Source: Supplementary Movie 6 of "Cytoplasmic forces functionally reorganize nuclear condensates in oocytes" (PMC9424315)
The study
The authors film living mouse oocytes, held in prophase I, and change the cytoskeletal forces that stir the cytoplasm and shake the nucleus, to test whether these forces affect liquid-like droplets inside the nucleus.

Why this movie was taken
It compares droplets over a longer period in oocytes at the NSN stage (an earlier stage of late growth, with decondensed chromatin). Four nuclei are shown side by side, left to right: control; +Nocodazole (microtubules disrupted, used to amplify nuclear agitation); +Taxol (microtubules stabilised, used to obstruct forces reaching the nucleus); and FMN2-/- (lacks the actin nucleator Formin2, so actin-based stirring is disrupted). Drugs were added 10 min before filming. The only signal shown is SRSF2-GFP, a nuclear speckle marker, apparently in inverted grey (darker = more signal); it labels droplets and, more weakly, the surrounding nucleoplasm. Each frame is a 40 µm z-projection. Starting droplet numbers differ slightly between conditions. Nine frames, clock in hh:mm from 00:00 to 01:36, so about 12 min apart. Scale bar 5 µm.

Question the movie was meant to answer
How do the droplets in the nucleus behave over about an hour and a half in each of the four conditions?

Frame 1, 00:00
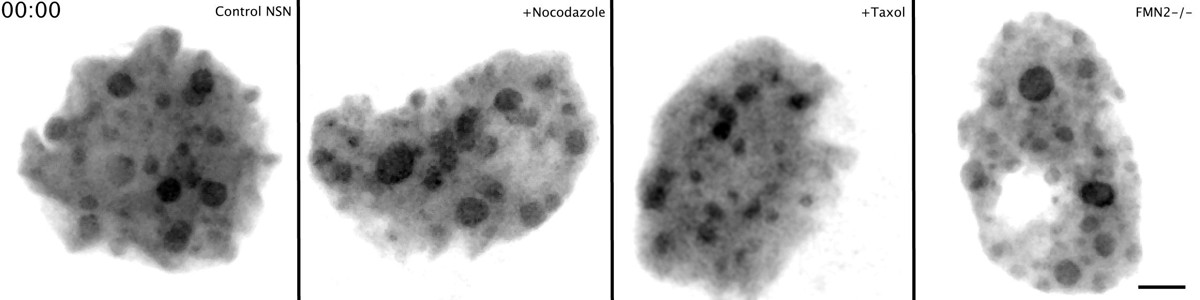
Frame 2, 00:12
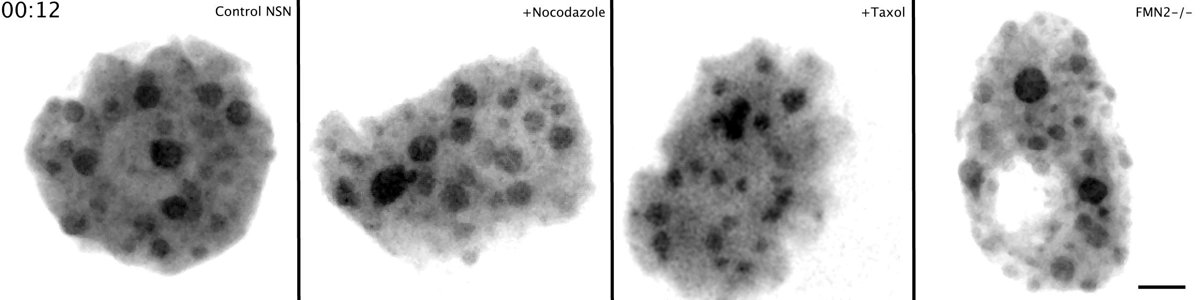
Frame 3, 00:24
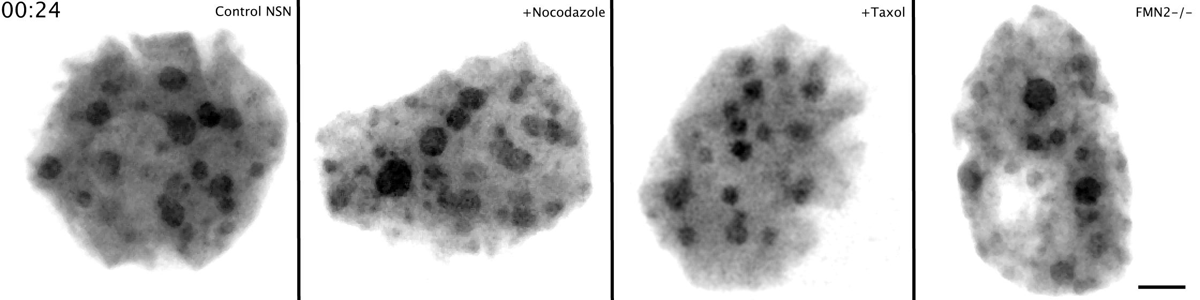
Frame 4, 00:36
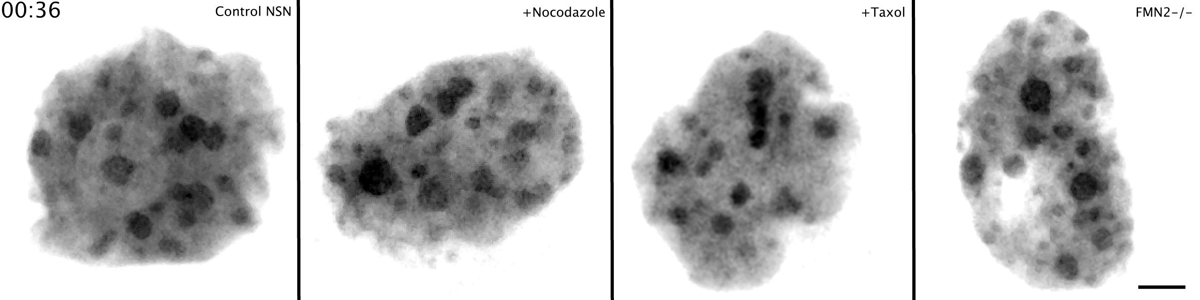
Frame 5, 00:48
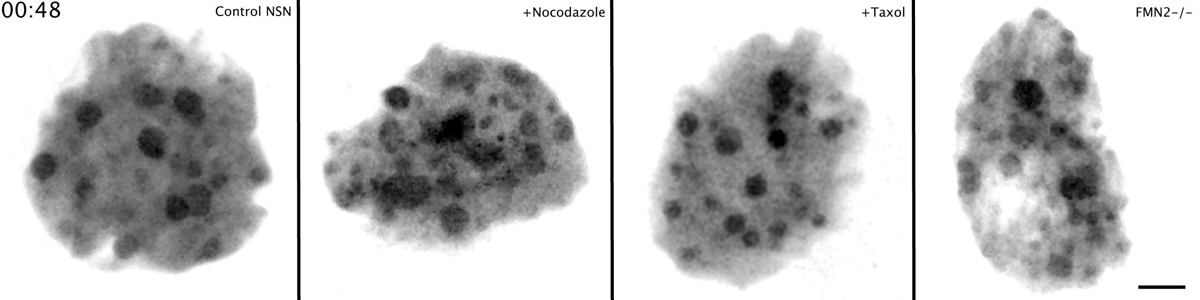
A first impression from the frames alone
The SRSF2-free region is nearly as empty as the outside, so it may span the nuclear depth or be an invagination. In a projection through 40 µm, a nucleolus with nucleoplasm above and below should look only paler, as the control's round zone does. Here the early region is close to outside background, meaning almost no SRSF2 lies anywhere along that depth. Either a large nucleolus spans a thin nucleus and touches the envelope on both faces, or cytoplasm enters through a deep fold or tunnel. Its gradual filling (with partial reopening at 00:36 and 01:00) would then be nucleoplasm and droplets moving over it, or a fold closing. This distinction is not settled by calling it a nucleolus.

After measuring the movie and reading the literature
White nuclear gap is largely a display effect
In the one Formin2-lacking nucleus filmed, the blank patch is truly signal-poor, but its 'as empty as outside' look is probably mostly clipped display, because a printed image that seems to show the same moment has grey signal over most of the patch; a nucleolus is the likeliest cause, which nobody has tested here.

First, what could not be tested. Deciding between a nucleolus and a fold needs xz views or an envelope label of this cell; neither exists here. Only one FMN2-/- nucleus was filmed this way, so no claim about the genotype is made.

A nucleolus excludes speckle protein, so it looks blank in one optical section; in a whole-nucleus projection, nucleoplasm above and below should tint it. The first reader saw a patch as white as the outside and inferred that its whole depth is empty.

The patch is real: about 2,000 pixels at display zero in frames 1 and 2, against none in 26 of 27 frames of the other three nuclei, and 7.5-8.1 µm across at half median. But the outside is clipped too, so equality cannot be read from the movie.

The paper prints what appears to be the same nucleus, mirrored, in Supplementary Fig. 6f. Its first panel has the droplets of movie frame 2. There most of the white patch is light grey with faint specks, and only a narrow core is near white. This goes far towards the reader's refutation condition, in 1 of 1 nucleus but only 1 of 3 panels: the later panels are as pale as the movie or paler. The match is by eye, the printed times differ from the matched frames, and another projection range is possible. I put display clipping as the main cause at about 75%.

Filling is mixed. Frames 7 and 8 are displayed darker: matching the rest of the nucleus needs offsets of 35-39 grey levels. After matching, the pale area still falls from 2,707 to 289 pixels, with enlargement at frames 4 and 6. Shifting the display alone does not recreate the hole. Raw depth recovers in frame 9.

A nucleolus is the likeliest structure (about 70%). Main nucleoli in Movie 4 are blank discs, partly clipped in 7 of 8 nuclei, and the paper shows two in an FMN2-/- NSN nucleus. Against this, the patch is less round than in-focus nucleoli, larger than the one FMN2-/- NSN nucleolus in Movie 4 (6.0-6.2 µm), and that one lies over 3 µm from the edge in plane, so closeness to the envelope is only inferred (about 55%). A fold is about 18%: mutant envelopes can be folded, but 7-8 µm is wide.

Movie 5 shows no zero interior in 2 of 2 nuclei. The nearest known work is the source paper, which prints the nucleus without discussing the patch. What remains is whether the narrow core is empty through the depth: about 20%, of low interest until the stack is resliced.

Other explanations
1) Fold or tunnel filled with cytoplasm, about 18%. For: irregular outline; near-white core; size changes in 12 min; pore staining shows long folds in the 1 FMN2-/- NSN nucleus printed (Supplementary Fig. 4f); invaginations occur in controls (Fig. 2a). Against: 7-8 µm is wide for a fold; grey signal over most of it in Fig. 6f t_i; no rim or entry path seen. It could still make the narrow core.
2) Pure display artefact over normal nucleoplasm, about 5%. Against: palest interior region in the movie and in 3 of 3 Fig. 6f panels; 0 of 3 other nuclei have such an area.
3) Chromatin block, vacuole or simply shallow nucleus, about 7%. The H2B-RFP panel (Supplementary Fig. 6h) does not clearly align with 6f, so it does not test this.
Filling: display shift (shown, partial); nucleus reshaping or droplets passing over, or a closing fold (untested).

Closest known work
PMC9424315 (source, opened in passages and figures): nearest. Same: nucleoli known by signal exclusion, several nucleoli and folded envelopes in FMN2-/-, this nucleus printed in Supplementary Fig. 6f. Differs: patch not discussed, depth not shown. Left as new: only whether a narrow core is empty through the depth, unresolved.
PMC10380668 (opened by keyword): speckles contact the oocyte's atypical nucleolus only briefly; no projection or depth result in the passages read.
Not opened, listing only: PMC11982682 (speckles scattered in NSN, aggregated in SN), PMC9243388 (envelope invaginations), PMC7054987 (nucleus centring by active diffusion); none seen to address the patch.

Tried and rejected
Hole against outside intensity: impossible, both clipped. Display shift as sole cause of filling: rejected, subtracting 35-50 grey levels from frames 7 and 8 gives 313-886 px at zero against 1,869 px in unadjusted frame 1. H2B-RFP panel to place the nucleolus: outlines do not clearly align. Mean depth from published volumes (read off the graph in Supplementary Fig. 4i) over projected area: about 7 µm mutant, 6.5 µm control, different fixed cells, so no evidence that the mutant nucleus is thinner. Nucleolus-to-envelope gap in Movie 4: 3.1-3.7 µm in the FMN2-/- NSN nucleus, which goes against contact; 0.9-1.9 µm in some Taxol and Nocodazole nuclei. Pixel registration of Fig. 6f to the movie: figure file not available to scripts, so matched by eye.

